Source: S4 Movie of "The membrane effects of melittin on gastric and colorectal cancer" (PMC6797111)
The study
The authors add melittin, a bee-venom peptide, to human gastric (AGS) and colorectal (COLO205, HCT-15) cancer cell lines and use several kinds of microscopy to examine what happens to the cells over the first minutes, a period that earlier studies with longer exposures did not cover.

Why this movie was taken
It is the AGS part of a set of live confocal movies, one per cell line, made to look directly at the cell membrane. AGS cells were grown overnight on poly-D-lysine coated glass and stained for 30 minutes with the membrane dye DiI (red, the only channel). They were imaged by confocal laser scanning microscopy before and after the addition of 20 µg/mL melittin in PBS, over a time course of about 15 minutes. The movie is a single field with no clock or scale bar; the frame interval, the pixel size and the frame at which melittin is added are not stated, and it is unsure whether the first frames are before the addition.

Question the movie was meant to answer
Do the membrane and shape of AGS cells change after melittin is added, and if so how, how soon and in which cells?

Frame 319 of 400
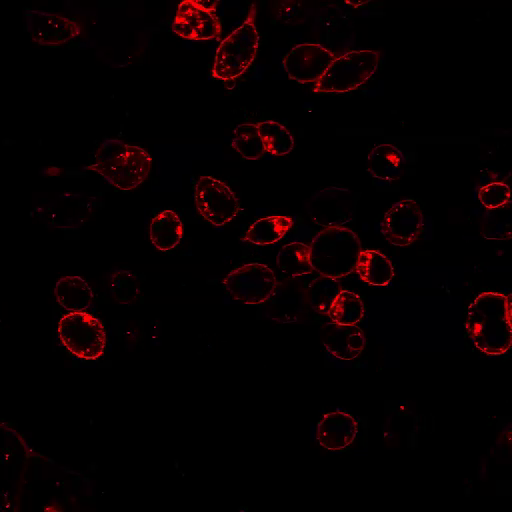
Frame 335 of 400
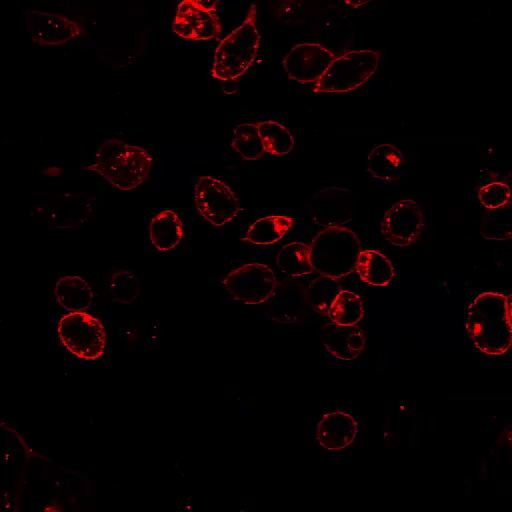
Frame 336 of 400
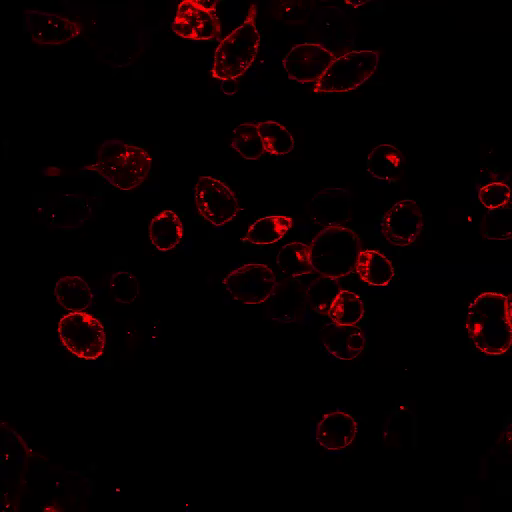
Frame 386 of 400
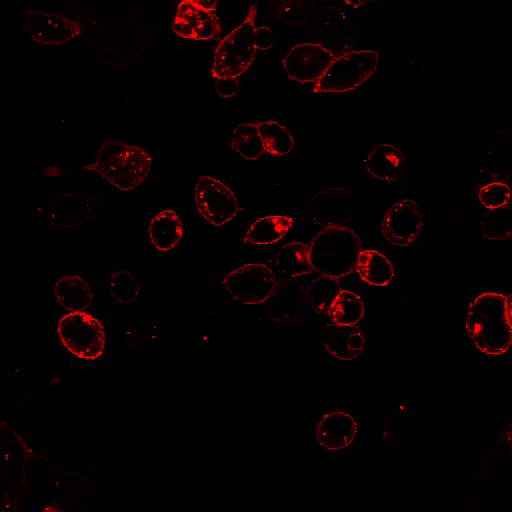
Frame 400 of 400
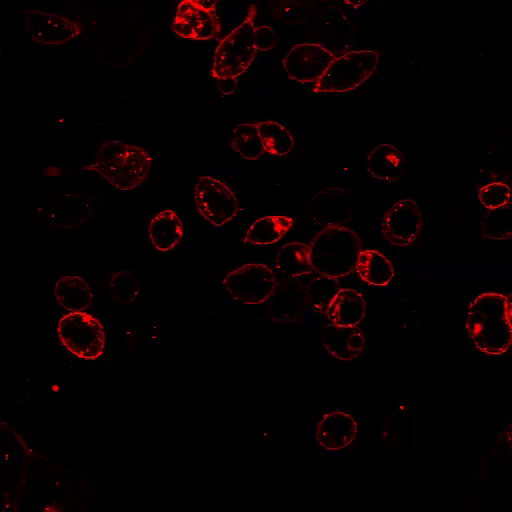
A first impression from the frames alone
One cell makes two blebs in sequence, and the older shrinks while the younger grows. Seen: a hollow, dim sphere grows from the lower end from about frame 308, is largest near frame 365 and is smaller by 400. A second sphere appears on the flank after about frame 350 and is still widening at the end. Opposite size changes in one cell argue against a focus shift. Known: ordinary blebs expand when membrane leaves the cortex and retract as actin reassembles. Inference: the two may share one pressure reservoir, so opening the second vents the first. The first takes tens of frames to fill, which would be slow for an ordinary bleb if the 400 frames evenly span about 15 minutes, and would fit filling by osmotic inflow rather than a contractile pressure pulse.

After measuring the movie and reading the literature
First bleb shrinks while a second grows
In one stomach-cancer cell filmed with bee-venom melittin, the body swells and two bubbles form in turn; they first grow together, then the older one shrinks while the younger keeps growing, but whether fluid passes between them was not tested.

What is missing comes first. This movie has a membrane dye, one optical plane and no untreated control, so it cannot show fluid passing between blebs, actin returning, water entering, or melittin as the cause. What follows is one measured cell with one pair of blebs.

A spindle-shaped AGS cell near the top is steady until about frame 280, then its outline grows by 21% in area by frame 352. A hollow bleb leaves its lower end at about frame 303 and reaches a radius of 12 pixels near frame 368. A second opens on the right flank at about 350 and reaches 11.5 pixels, while the first falls to 8.3. Both stay attached and round. Drift is at most 0.2 pixel and no video refresh falls at the reversal. Fits to neighbouring cells wander by about 1 pixel, so focus is not perfectly controlled. The dim disc at frame 286 is a different object.

The first reader's idea is partly supported. Opening the second bleb did not promptly vent the first: both grew for about 15 frames and their summed volume doubled. Afterwards the first lost about 4,400 cubic pixels and the second gained about 3,100, so the sum fell by 11-14%. A second fitting method agrees on direction but differs on amounts. The body also shrinks late, so total volume is not shown to be conserved. Size alone cannot choose the loser, because the first was larger when it began to shrink. Active retraction remains a serious rival.

Swelling during filling favours water entry. Filling takes about 2.4 minutes if frames are even, an assumption that Fig 4A's 5-minute panel fits near frame 134.

In the brightfield AGS movie, six hand-picked cells show one protrusion emptying as another enlarges. One was measured: its bulb shrank from 171 to 47 pixels over frames 90-110 while the opposite bleb grew from radius 13.6 to 15.9 and then levelled off. The bleb was already growing beforehand, and it grew more than such a bulb could supply, so simple transfer is not enough there. A second cell could not be fitted. COLO205 and HCT-15 showed no case at overview scale, unmeasured.

The paper shows swelling and a growing bleb in another cell, without pairing; Figs 2, 5 and 6 add no dynamics of pairs. Nystatin-treated cells already show growing, vanishing and merging blebs, and a model couples successive blebs through pressure. This is a measured single example of a known kind.

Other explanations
1. Ordinary bleb retraction by returning actin, with an independent second bleb (about 30%). For: the first stays round with constant rim brightness and reverses after a plateau. Against: near-matching volume budget and prior body swelling need separate reasons. Not excluded, and compatible with a shared reservoir.

2. Late water loss by the whole cell (about 10%). For: parent -5%, bleb sum -11 to -14%. Against: the second bleb still grows from about 3200 to 6300 px3.

3. The first bleb tilts or moves out of the focal plane (about 7%). For: one plane only, and control-cell fits wander. Against: rim stays sharp and attached and retreats smoothly.

4. Separate vesicles or video artefact (under 3%). Both spheres emerge from the outline and stay attached. Cytosolic continuity itself was not tested.

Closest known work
Nearest opened: PMC5082891 (keyword passages), nystatin on CHO cells. Same: a pore former, slow growth of blebs over about 10 minutes, blebs that appear and disappear and often merge, an osmotic model. Left as new: one measured pair in one melittin-treated AGS cell, with growth together followed by opposite changes; no general rule.

PMC4632591 (keyword passages), a model in which pressure falls as a bleb grows and rises as it retracts, so a contracting primary bleb could start a second. Same: blebs coupled by cell pressure. Different: here the second opens before the first contracts. It also states that multiple blebs are seen to expand and contract simultaneously.

Abstracts only: PMC7817837, PMC8293990 and PMC4395349. None of these abstracts reports paired volume exchange.

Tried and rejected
First circle tracker locked onto the apex below frame 346; replaced by edge fits. Threshold-and-fill parent area gave zeros after 350; replaced by ray outline. Neck-chord estimates were inconsistent. The model-free second-bleb apex is unreliable late. Fig 4A cell: bulb and bleb measurement failed because the box held other structures; by eye its process bulb swells to about frames 103-115 and then shrinks. S1: first script ran out of memory; a single-row rim position in the usable cell was flat (1067-1069 over frames 80-125) and then jumped, so it did not itself show growth; the circle fit did. S1 lower spindle: the circle fit missed the left bleb entirely and is discarded; texture in the right-hand box fell from 415 to 99 pixels over frames 90-160, consistent with the right bulb emptying.

